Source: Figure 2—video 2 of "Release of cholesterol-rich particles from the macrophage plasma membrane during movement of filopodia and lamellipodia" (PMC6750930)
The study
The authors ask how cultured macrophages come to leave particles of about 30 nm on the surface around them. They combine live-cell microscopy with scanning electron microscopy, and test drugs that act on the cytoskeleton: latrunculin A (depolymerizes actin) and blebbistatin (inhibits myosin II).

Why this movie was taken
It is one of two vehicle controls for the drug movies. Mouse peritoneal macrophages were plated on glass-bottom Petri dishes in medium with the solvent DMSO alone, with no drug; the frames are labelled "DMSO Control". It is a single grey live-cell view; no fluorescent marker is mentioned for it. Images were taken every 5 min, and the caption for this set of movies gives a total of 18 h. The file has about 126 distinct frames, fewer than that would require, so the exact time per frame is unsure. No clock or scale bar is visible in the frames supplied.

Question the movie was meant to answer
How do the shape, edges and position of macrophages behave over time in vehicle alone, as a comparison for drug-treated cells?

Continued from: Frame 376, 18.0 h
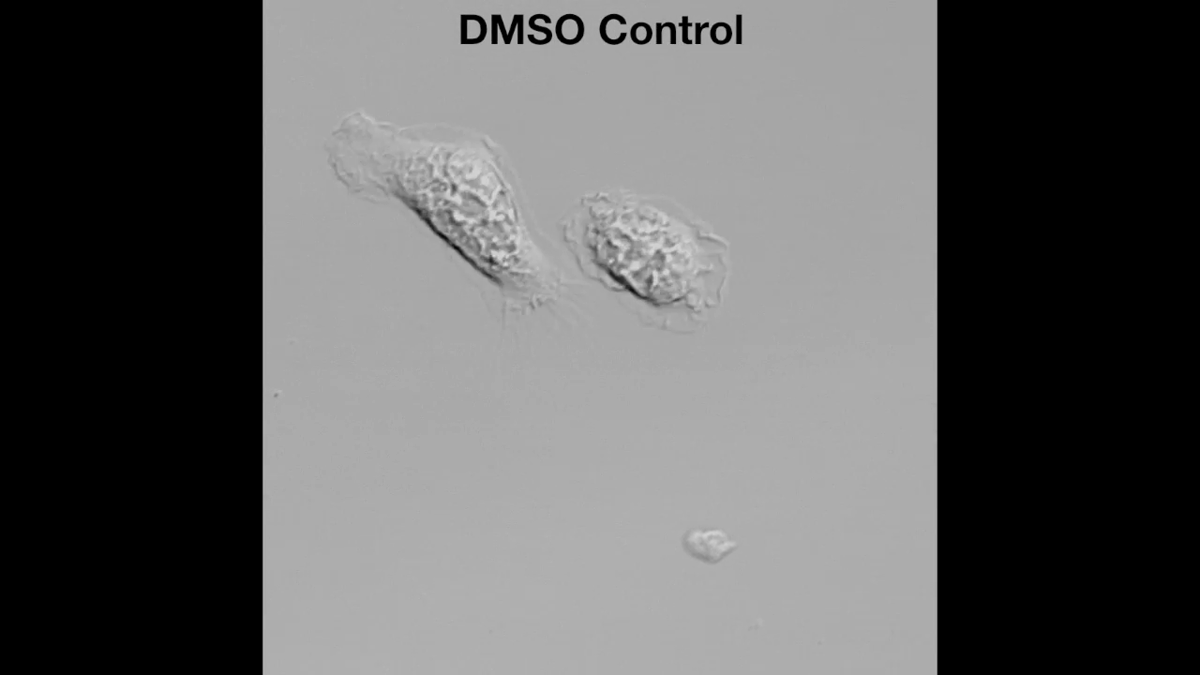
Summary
Macrophages crawl by coupling actin-driven protrusion at one end to adhesion, myosin II contraction and rear release; these molecular roles come from other work, as nothing is labelled here. The lower macrophage extended toward its rounded neighbour (0–1.4 h), turned along its free flank (2.7–3.6 h), then lost polarity as its front withdrew before its rear had let go (4.9–6.3 h). It ruffled with no dominant front until about 9.6 h, a remnant of its rear sheet staying anchored between streaks. It rebuilt a front near its old end, lunged forward at 12.0–12.2 h after its rear had begun to yield, and crawled at a varying pace, turning away, until 18.0 h. Many thin trial sheets at its front and free flank did not last. A third macrophage stayed polarized, crossed the view with a tapering tail, and was gone by 14.4 h. The rounded macrophage ruffled throughout and slowly spread: its skirt widened and its tall body flattened and became more oval, almost in place. Withdrawing edges left fine streaks, probably retraction fibres, which other cells also leave behind rears and withdrawn lamellipodia (PMC11081009). They lasted for hours in places and later faded. They are a plausible source of the particles, which cannot be resolved here.

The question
In vehicle alone, macrophages keep their edges active, alternating thin sheets with folded ruffles, but travel only when one front dominates and the rear releases. The movie answers this clearly for these cells, but only partly for the population: it shows three macrophages, one briefly. The lower cell is spread and elongated at 0.0 h, unpolarized at 6.9 h, rebuilding at 9.6 h, crawling at 13.1 h and turned at 18.0 h, its body ending nearly two body lengths from its start. Its withdrawing edges show streaks from about 3.6 h beside the neighbour and 4.2 h at the rear. The rounded cell's body shifts by less than a fifth of its own width between 0.0 and 18.0 h. Failure to travel therefore cannot by itself mark a drug effect. Edge behaviour looks more telling: in one companion latrunculin movie the cells lack the broad ruffled skirt, while in one blebbistatin movie a cell keeps a wide sheet without travelling. Rates remain uncertain, because 126 views at 5 min would span about 10.5 h rather than 18 h.

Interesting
1. The lower macrophage twice favoured its free side beside its neighbour (2.7–3.6 h and 10.1–10.8 h), and later turned further away. This could be contact inhibition, known in fly haemocytes (PMC4398973), simple obstruction or chance. Confidence is low to moderate, from one pair. Track many isolated and colliding cells, and compare collisions with inert obstacles while imaging Rac activity.

2. The same cell rebuilt its front near its old end after hours without polarity. Lasting cell organization, remaining adhesions or rear tethers could bias this choice. That it happened is fairly certain; any memory is a guess. Image the centrosome, microtubules and adhesions through collapse and recovery, then disrupt microtubules or sever rear tethers by laser.

3. The third macrophage's last streaks faded between 13.5 and 14.4 h, after its rear had nearly left view. They could have detached, thinned, been pulled in or broken into particles. Fading is clear, though thinning below visibility is possible; its cause is unknown. Follow membrane-labelled streaks by TIRF, then examine the same sites by scanning electron microscopy.

